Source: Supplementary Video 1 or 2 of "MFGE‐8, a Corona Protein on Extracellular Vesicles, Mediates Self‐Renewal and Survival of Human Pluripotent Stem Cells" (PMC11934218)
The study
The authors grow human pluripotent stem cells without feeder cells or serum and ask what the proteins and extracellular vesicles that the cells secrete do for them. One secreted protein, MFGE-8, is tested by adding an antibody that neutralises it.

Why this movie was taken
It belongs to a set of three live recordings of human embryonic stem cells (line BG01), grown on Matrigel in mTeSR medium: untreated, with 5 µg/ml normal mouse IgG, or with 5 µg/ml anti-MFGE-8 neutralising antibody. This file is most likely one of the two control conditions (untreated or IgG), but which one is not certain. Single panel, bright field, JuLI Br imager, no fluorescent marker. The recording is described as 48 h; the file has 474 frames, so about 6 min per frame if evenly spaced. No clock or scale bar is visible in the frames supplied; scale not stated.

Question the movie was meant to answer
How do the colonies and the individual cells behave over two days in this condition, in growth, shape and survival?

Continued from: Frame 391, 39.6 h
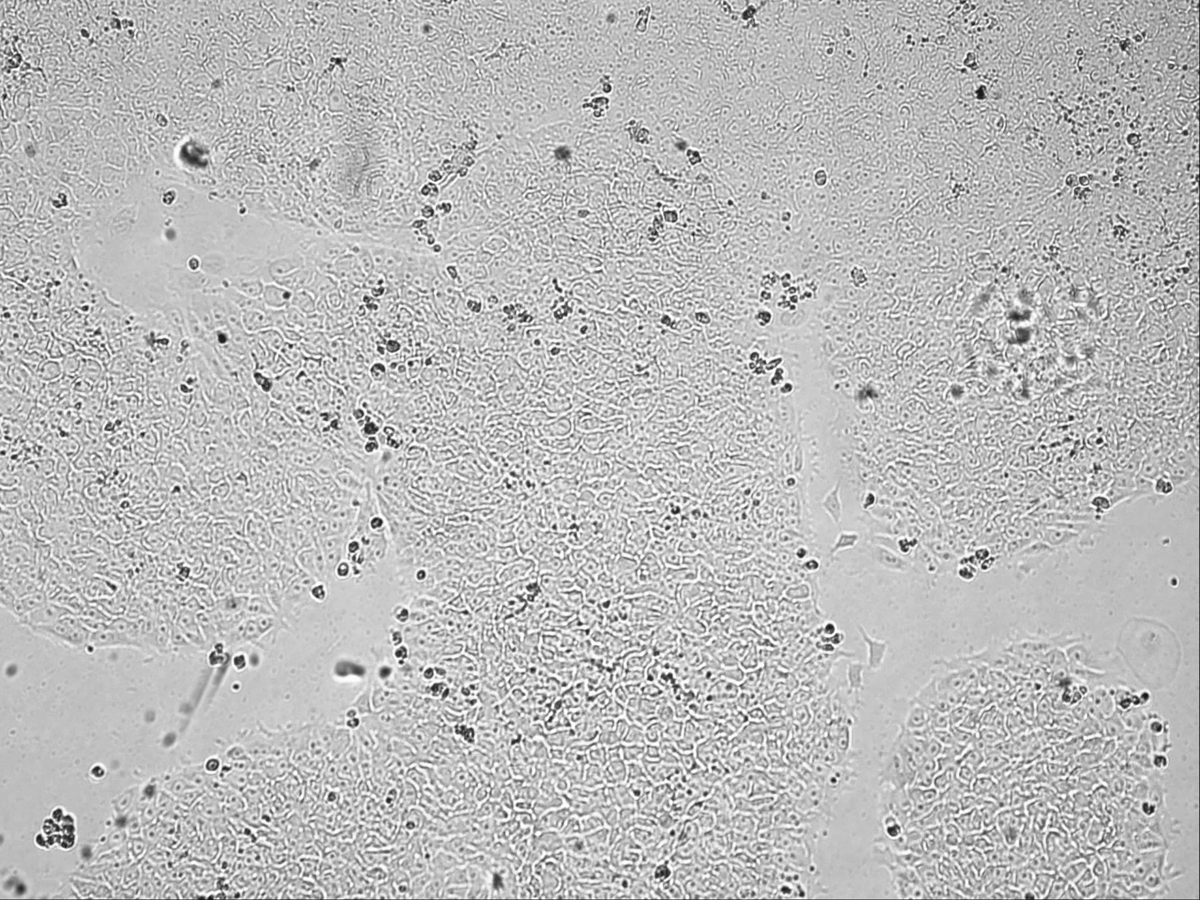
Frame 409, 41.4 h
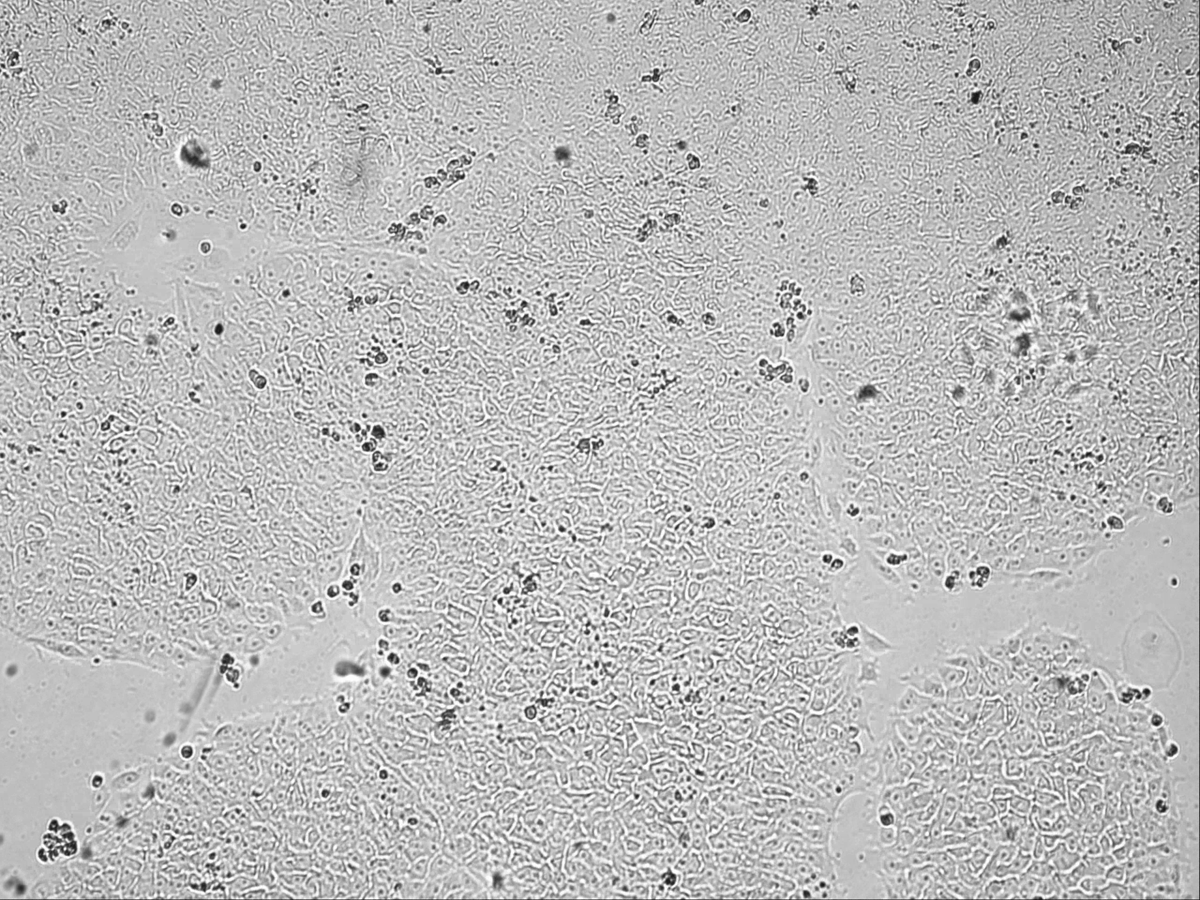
The epithelium is now closing most of its remaining gaps, with about 95% of the field covered. Central and right sheets draw the corridor down to a slit, and the upper daughter pair, still free at 40.8 h, is caught in it at 41.4 h: two cells at the same positions are now stretched along the slit between the advancing edges. The lower pair touches or nearly touches the central sheet, about 21 h after division. Neither pair has visibly divided again. Cells crawl into the gap above the arm, which loses roughly half its area, and one large spread cell spans the notch between left and central sheets. The lower-right colony also nears the central sheet. Lamellipodial crawling probably dominates.

Death continues within the closed sheet. The large branched patches fragment and fade, while two new dark foci appear by about 40.2 h, become lobed or branched by 40.8 h, then granular or clustered by 41.4 h. This repeated sequence strengthens the apoptosis reading. Crowding is a possible cause, but the spacing of the central sheet's mosaic has hardly changed since about 18 h; neither extrusion nor uptake is resolved.

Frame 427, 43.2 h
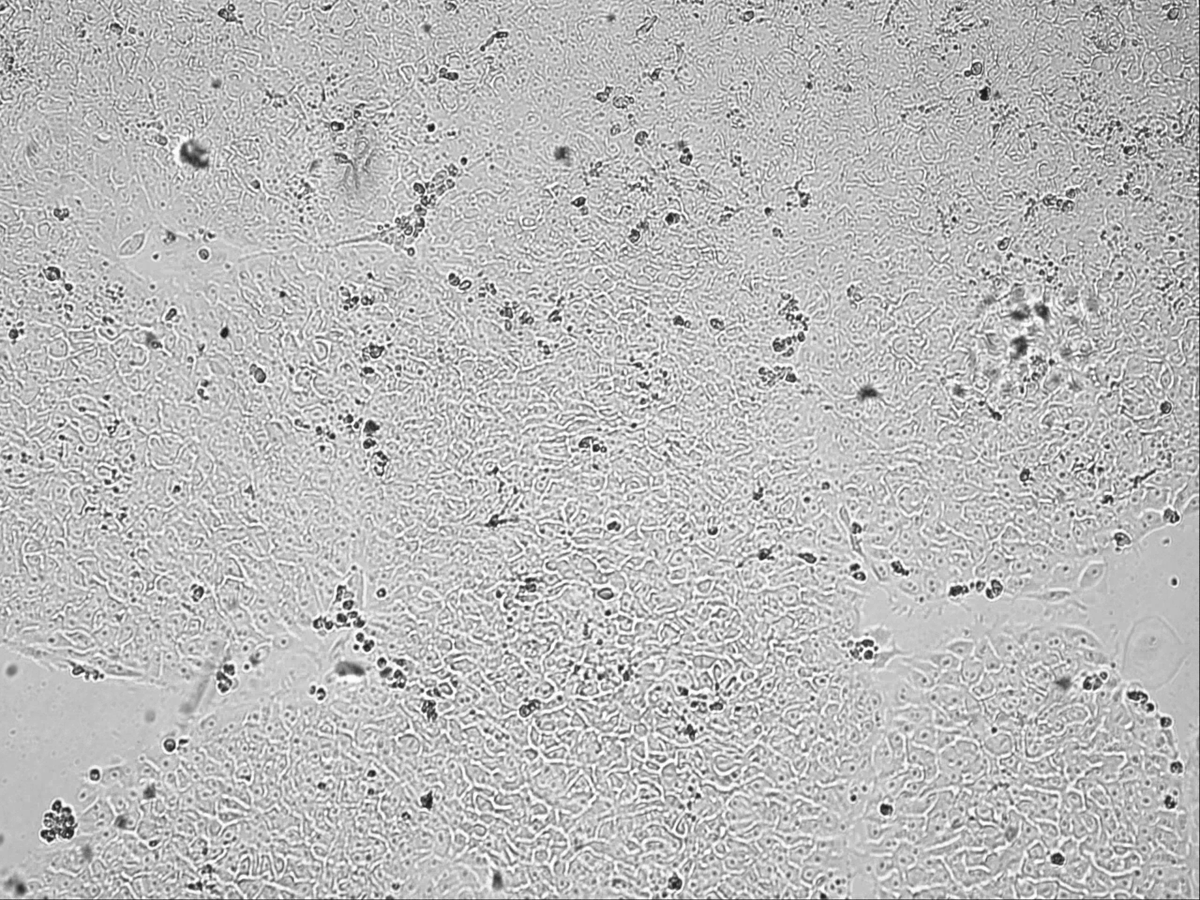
The epithelium is completing its fusion: the central sheet now joins the lower-right colony along most of their facing edges. Their bare strip narrows by about 42.0 h and is largely bridged by 43.2 h. The slit between the central and right sheets also closes around two spindle-shaped cells, which by continuous position are probably the upper daughter pair, now enclosed in the seam about 23 h after their birth. They are still distinct from the sheet's mosaic, so true incorporation is unproven. At the lower pair's position, spiky cells bearing dark bodies sit where the sheets converge, so incorporation looks likely but individual identities are uncertain.

The gap above the arm shrinks further, and the left and central sheets narrow the channel between them while dark bodies gather at its apex. Converging cell edges probably sweep them together, whether or not they bind.

Death accompanies closure. New dark, branched foci appear within the sheet, one by 43.2 h, while beads line the left colony's taut margin by 42.6 h, either a fragmenting edge cell or collected debris. Local death therefore coexists with continued spreading; clearance remains unproven.

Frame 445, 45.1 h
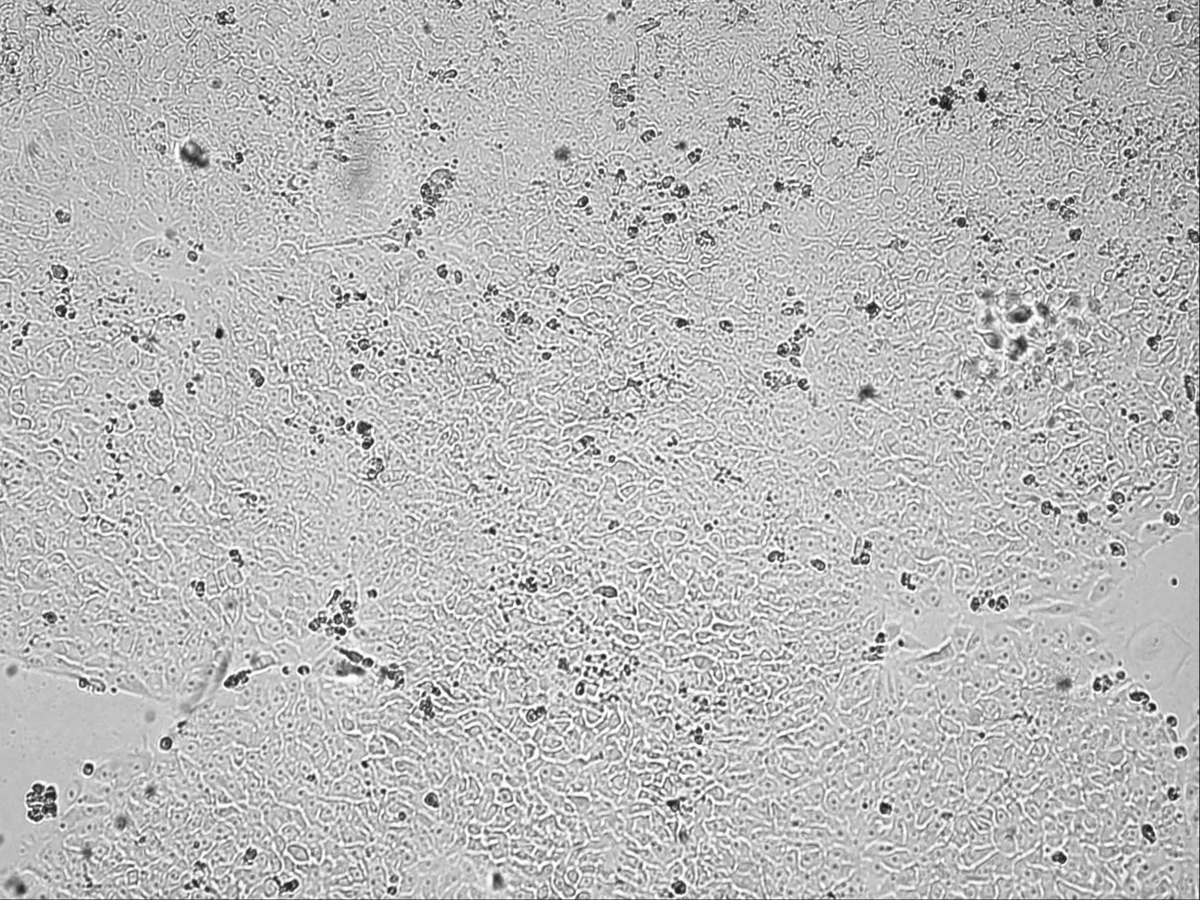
The epithelium is now sealing its last inner corridor: the right sheet and the lower-right colony, separated by a bare inlet at 43.2 h, are bridged by stretched, spread cells by about 44.4 h. At 45.1 h only a small hole with a spiky cell and the open outer bay remain there. The elongated cells at the old slit merge into the sheet, so the daughters can no longer be followed. The gap above the arm nearly disappears as its spindle-shaped occupant flattens. Crawling, flattening and new junctions probably dominate.

Where the left and central sheets meet, dark bodies become strung along the seam, while the large clump at the central sheet's margin moves outward, probably carried by advancing cells. Both support transport over clearance.

Cell death continues. One branched focus fades by 43.8 h; another in the left sheet appears by 44.4 h and breaks into beads by 45.1 h, when further lobed clusters are present. Repeated images make the timings approximate, and extrusion and uptake remain unresolved.

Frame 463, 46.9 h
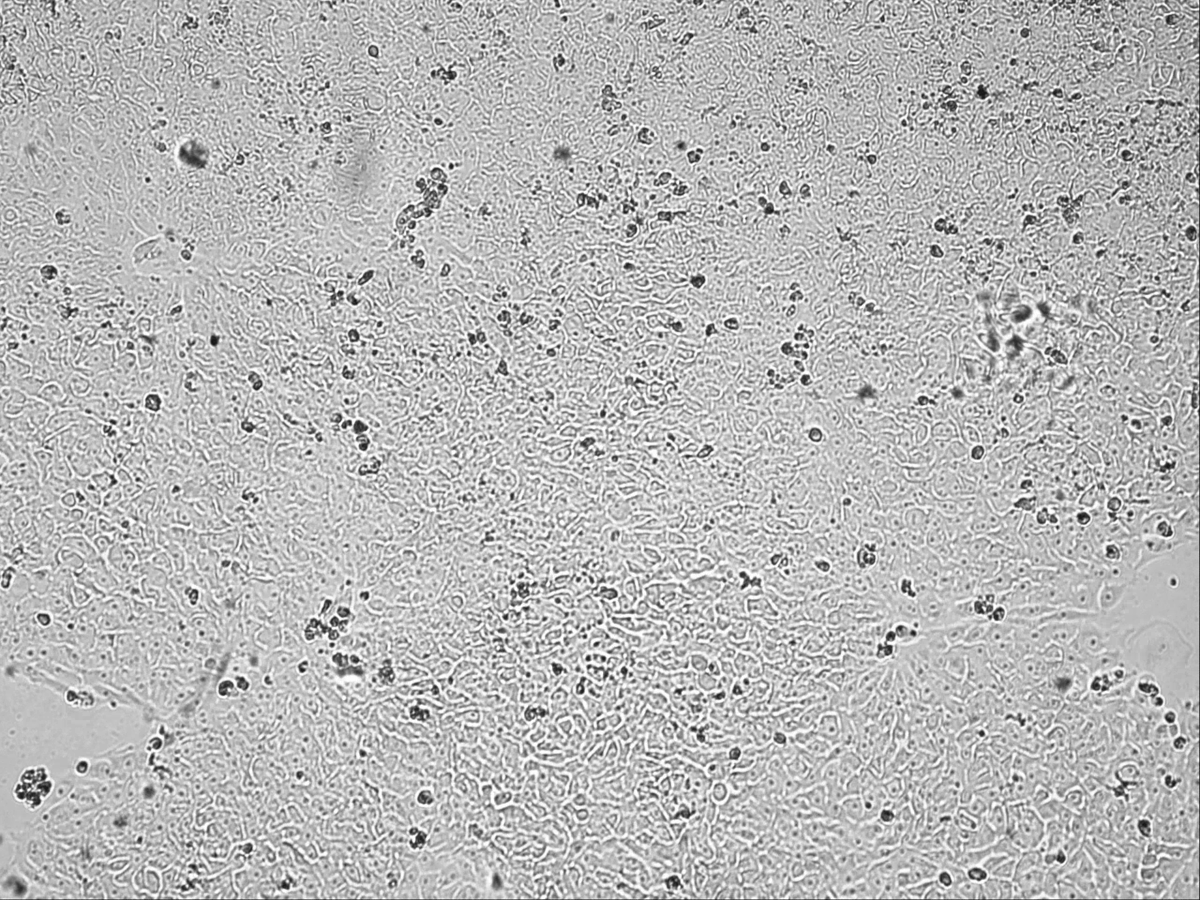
The epithelium is now nearly one continuous sheet, with open matrix visible mainly in the two outer bays. The small hole between the right sheet and lower-right colony closes as its spiky cell flattens or joins the edges; dark bodies remain clumped at the site. Above the arm, the last spindle-shaped outline disappears by about 45.7 h and the bodies beside it gather into a tighter group. Along the left–central seam, strung bodies likewise compact into rounded clumps while cells fill between them. Cell crawling and tightening junctions probably pack this debris together, which still gives no evidence of engulfment.

The bays keep filling as flat cells creep in: the left one loses about two fifths of its open area and the right one about a quarter to a third. The large clump at the central sheet's margin shifts farther outward with its supporting cells.

Death continues: two branched foci in the right sheet break up or fade, and new ones are present there and in the lower-right colony by 46.9 h. In this probable control, the cells thus sustain spreading and cohesion despite scattered death; crowding remains only a possible cause.

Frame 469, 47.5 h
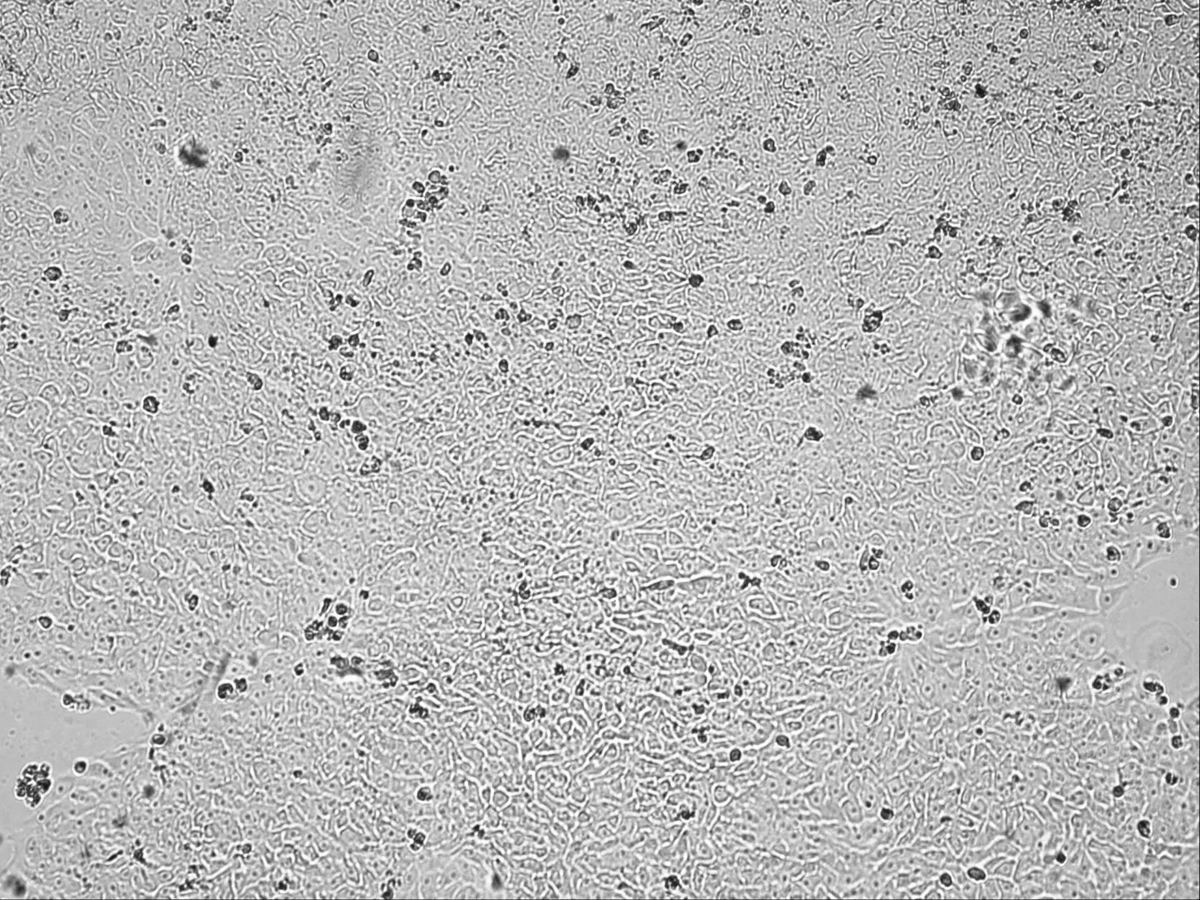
Cell death continues inside an otherwise cohesive epithelium. New elongated or branched dark foci have appeared by 47.5 h in the central sheet and toward the right sheet. The branched focus in the lower-right colony has condensed into a round body, and some granular clusters have thinned. This repeats the elongate-then-round sequence seen since about 40 h and fits apoptotic cells being squeezed and fragmented among neighbours, although extrusion, dispersal and uptake remain unresolved. The field holds one image until 47.4 h, so neither the order nor the speed of these changes can be read.

The sheet stays sealed over its former gaps, and its outer bays barely change. Older clumps shift only slightly with the cells beneath them, again favouring carriage over clearance. Over two days in this probable control, separate colonies became a nearly confluent epithelium while individual cells kept dying. Any role for MFGE-8 needs comparison with the antibody-treated movie.

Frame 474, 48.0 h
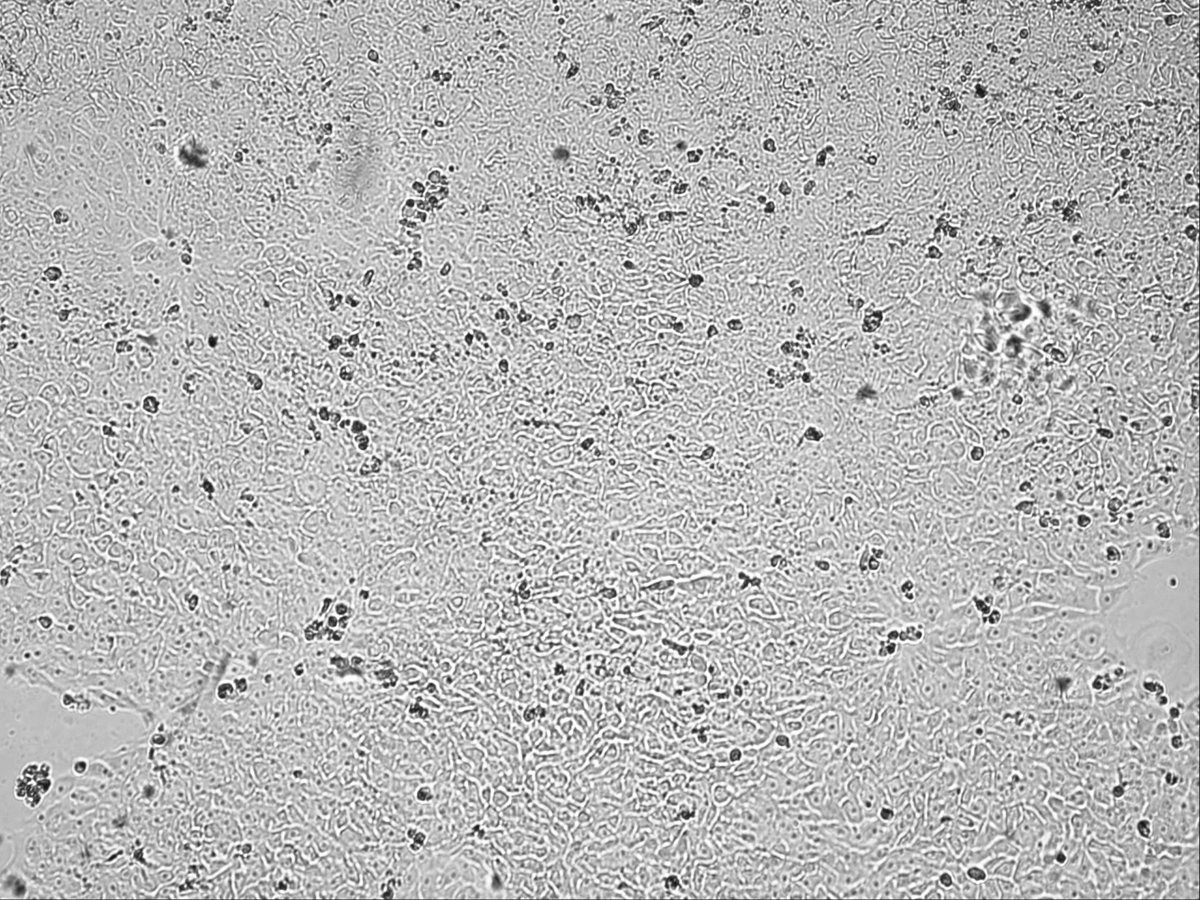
The epithelium cannot be seen to change over this last nominal half hour, because the picture at 48.0 h is the same acquisition as at 47.5 h. The stillness is therefore no evidence that growth, movement or death has ceased, and the foci that were new at 47.5 h cannot be followed to extrusion, dispersal or uptake.

The culture's end state is still informative. Nearly the whole field is covered. Cells bordering the open bays lie broad and flat, some with distinct nuclei, while many interior cells form a tight mosaic. Free matrix probably lets edge cells spread. The interior mosaic is spaced much as it was at about 18 h, although the covered area has since grown about two and a half times, so the sheet probably gained cells by division and inflow rather than by stretching the ones it had. The same observation gives no sign of progressive compression. Dark bodies persist both in the interior and along the bay margins, so crowding alone need not explain all the death or debris, especially as moving cells carried some of it there.

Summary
These human embryonic stem cells grow as cohesive epithelial islands. Protrusions pull on the matrix, contractile edges shape the margins, and new junctions, presumably E-cadherin, join colonies that meet. At 0 h about a dozen islands and a few single cells cover roughly 27% of the field. Fusion dominates at first, with little gain in cover: small central islands join by 6–10 h, the two large central colonies by 16.4 h, the left colony by 23.7 h and the lower-left colony soon after. Joins can be strained and later widen, as in the arm at 16–24 h. Isolated cells divide at about 18–21 h. Cover reaches 40% at 19 h, 54% at 27 h and 85% at 37 h, and enclosed gaps close between 34 and 47 h, leaving a nearly confluent sheet with two shrinking outer bays. Cells die throughout; from about 27–31 h probable dying cells also appear as stringy, then branched, dark foci within the dense sheets. Moving cells carry and gather dark bodies: one cell that died at about 2 h lay still until the sheet's edge picked it up at about 28 h. Engulfment was never resolved. The file holds only 79 images, each shown for about 37 min if they span 48 h, so quick events such as mitotic rounding are undersampled.

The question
The movie answers it partly. Growth is clear: sparse islands (0 h) become a nearly continuous epithelium (48.0 h), with cover rising about 3.6-fold. The spacing of the central mosaic hardly changes after about 18 h, so stretching cannot explain this and a rise in cell number is likely, although colonies also entered from outside the field. Shape changes from spiky, separate islands to fused sheets with smoother margins (16.4, 29.2 h), then a mosaic with flatter cells at open edges (41.4, 48.0 h). Single cells can survive and divide (17.7–21.3 h), while scattered death persists; dark bodies increase roughly in step with cover, but division and death rates cannot be counted. The condition is still uncertain. Of the two companion recordings, whose labels are not given either, one also becomes a cohesive sheet, while in the other the sheets loosen into single cells that round up and die. This movie resembles the former. If the latter is the antibody movie, which is likely but unconfirmed, MFGE-8 supports cohesion and survival, in line with reports that it promotes adhesion and growth of human pluripotent cells on uncoated dishes [PMC6036234].

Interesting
1. Dark branched foci inside dense sheets become rounded clusters within one to a few hours (31–33.5 h, 39–41 h). They could be apoptotic cells squeezed out by neighbours. I am fairly confident of death, but unsure of extrusion, and crowding is weakened as a cause because cell spacing did not measurably tighten. Test with a caspase reporter and z-stacks at several plating densities.

2. Four daughters of isolated cells crawled for about 20 h without dying or visibly dividing again, and pairs met repeatedly without forming a lasting epithelium, while colonies fused readily. In other work most daughters of isolated normal cells die within hours, whereas culture-adapted cells survive [PMC4110749]. These cells may have weak junctions, an adapted genome or a changed state. Confidence is high for the behaviour and low for the cause. Test with an E-cadherin reporter, karyotyping, then OCT4 and NANOG staining.

3. A cell near the upper-left colony has a long thin process at 16.4 h, and one there at 29.2 h has fine processes at both ends; near the lower-right colony, a very broad, thin cell is visible at 29.2 and 41.4 h. These could be spontaneously differentiating cells, although stretched tethers or senescence could explain them. Confidence is low. Test by tracking, then staining for OCT4, lineage markers (including TUBB3) and senescence.

